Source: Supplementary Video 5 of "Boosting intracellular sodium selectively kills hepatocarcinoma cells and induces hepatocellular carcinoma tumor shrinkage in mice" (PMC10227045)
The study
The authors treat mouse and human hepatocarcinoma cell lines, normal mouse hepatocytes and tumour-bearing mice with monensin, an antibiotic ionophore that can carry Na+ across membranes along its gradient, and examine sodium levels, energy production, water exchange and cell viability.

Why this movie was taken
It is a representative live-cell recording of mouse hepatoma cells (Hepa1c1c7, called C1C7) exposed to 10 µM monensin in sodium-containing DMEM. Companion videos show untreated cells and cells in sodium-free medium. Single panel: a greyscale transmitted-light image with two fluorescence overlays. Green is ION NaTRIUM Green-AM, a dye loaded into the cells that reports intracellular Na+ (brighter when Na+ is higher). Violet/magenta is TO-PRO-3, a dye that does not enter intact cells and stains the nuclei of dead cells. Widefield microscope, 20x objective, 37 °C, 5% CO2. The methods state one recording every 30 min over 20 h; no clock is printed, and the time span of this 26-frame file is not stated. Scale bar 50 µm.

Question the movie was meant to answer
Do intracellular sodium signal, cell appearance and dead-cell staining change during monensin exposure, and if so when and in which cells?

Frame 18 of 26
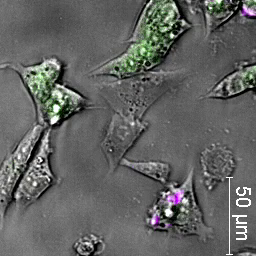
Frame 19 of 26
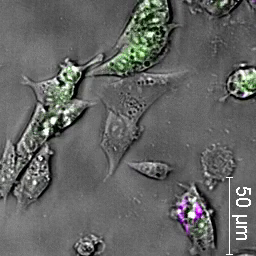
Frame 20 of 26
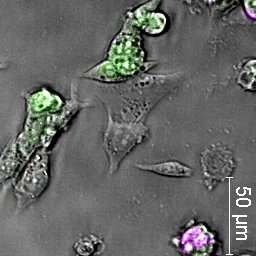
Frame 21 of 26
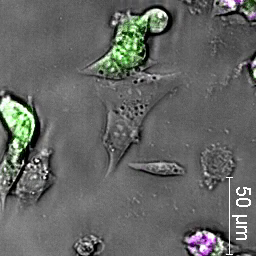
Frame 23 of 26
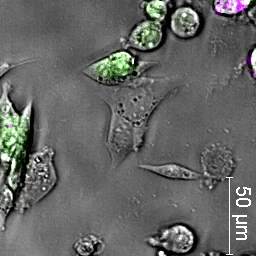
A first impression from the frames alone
A broadly TO-PRO-3-stained body is replaced within one interval by a rounded, unstained, still-active cell. Seen: staining fills most of the contracted body in frames 20 and 21, beside a small unstained margin with faint ION NaTRIUM Green. In frame 22 a rounded cell with a process sits close by and has no visible TO-PRO-3. It keeps changing shape through frame 25, with a smooth lateral bleb. The upper-edge body stays strongly stained in frame 22, so the channel had not failed. Known: DNA-bound TO-PRO-3 in a permeabilised nucleus does not normally clear quickly. Inference: the stained remains detached from a living cell, an engulfed load was expelled, or one body was swapped for another. If this is common, counting TO-PRO-3-positive objects would overstate death at one time and miss it later.

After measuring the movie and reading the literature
Dead-cell stain disappears beside an unstained cell
Once, in one movie, a clump marked as dead by a dye vanished between two pictures and a rounded, unmarked, moving cell stood in its place, but the clump was already cut by the picture's lower edge, so it may simply have slipped out of view.

The tests that would settle this, a wider raw field around frame 22, depth and a nuclear or membrane label, cannot be run on these files. What follows concerns one event.

The first reader saw something real. In frames 20 and 21 a contracted body at the lower edge is broadly stained with the dead-cell dye (479 and 373 pixels); in frame 22 stain there is zero and stays zero. A rounded cell with a left-hand process stands there, moving and changing shape until frame 25. The channel worked, because upper-edge stain rose from 91 to 448 pixels, and the field did not jump or defocus.

The pixels do not show a dead cell recovering or a living cell shedding a corpse. The body is cut by the lower border, and its stain first touches the last pixel row in frame 21. The site had long been composite, with stained pieces on or beside a spread, faintly green, unstained cell. The economical reading, inferred, is that stained remains left view and an intact cell stayed or came in. Two measurements go against it. Leaving needs about 22 pixels of downward travel, and only one of seven measured steps was that large; the last was 9.5, though truncated by the border. The strip visible along the edge in frames 22-23 carries no stain. I put departure at about 68%.

No other movie matched this field. Video 2, the same treatment, gives a softer parallel away from edges. In 10 of 331 object-transitions, at about nine places, a compact stained spot disappears. All ten places still hold cell-like texture, against 28% of random stain-free points. That supports stain loss with a cell remaining, but not that it is the same cell, nor how the stain went; intervals are unstated and bleaching is uncontrolled. A few losses occur in untreated and sodium-free movies, so nothing ties this to monensin.

The paper does not report it. Fig 1c uses, by eye, frame 18 with discrete stained pieces as its example of death and omits frames 20-22. Fig 5 and Supplementary Fig 4, cited for dye permeability, contain no TO-PRO-3. The nearest opened paper shows ordinary cells engulfing killed neighbours at endpoints; loss of the load over time would be what remains new, and it is not established. I score this event as probably a field-edge effect, with a modest counting caution.

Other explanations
1) Same cell lost its stain (resealing, digestion, DNA loss, bleaching): about 14%. FOR: in Video 2, 10 of 10 strict losses still have cell-like texture at the spot, against 28% of 11,155 random stain-free points. AGAINST: those are compact spots over unstated intervals, cell identity is unproven, and here 373 px vanish in one interval while upper-edge stain persists. 2) Living cell expelled or cleared an engulfed load in view: about 10%. FOR: stained pieces lie inside the outline of a spread cell in frames 17-19. AGAINST: no depth or membrane label, no expelled stained object visible. 3) Stain hidden by overlying bright transmitted light or by the body turning: about 5%. AGAINST: the frame-22 cell is mostly mid-grey. 4) Focus, stage, channel or display failure: about 3%. AGAINST: checks. Percentages are judgement.

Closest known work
Nearest opened: PMC6695441, where 21 normal cell lines engulf killed, dye-labelled cells of their own type. Same: a live cell can hold stained dead material. Different: endpoint counts, normal cells, no later loss or separation. PMC7864402 (opened): similar uptake at 1-4 h, no impermeant death dye followed. PMC9622947 (opened): review of ESCRT membrane repair and survival; relevant to rival 1 only. PMC6980413 (opened): dead cells rupture in trypan blue and are under-counted; same counting consequence, different cause, not seen with propidium iodide. Abstract only: PMC6482146, PMC4685271, both bacterial. Left as new, if true: loss of TO-PRO-3 objects over time while hepatoma cells remain; not established here.

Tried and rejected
Video 5 as a crop of a wide-field movie: best template match 0.19, against 0.27 for the same field two frames apart and 0.10 for twenty frames apart, so no match but a weak control. Focus/stage jump and channel failure rejected. Fall of stained objects in Video 2 (181 at frame 3 to 81 at frame 7) not accepted as recovery: intervals unstated, cells move, bleaching not excluded. Of 15 apparent Video 2 losses, 5 dropped out at a lower threshold. Chance presence of a cell at the 10 remaining spots is unlikely (10 of 10 vs 28% of random points), but random points ignore cell clustering, and texture is not identity. Eight literature searches gave no matching report.

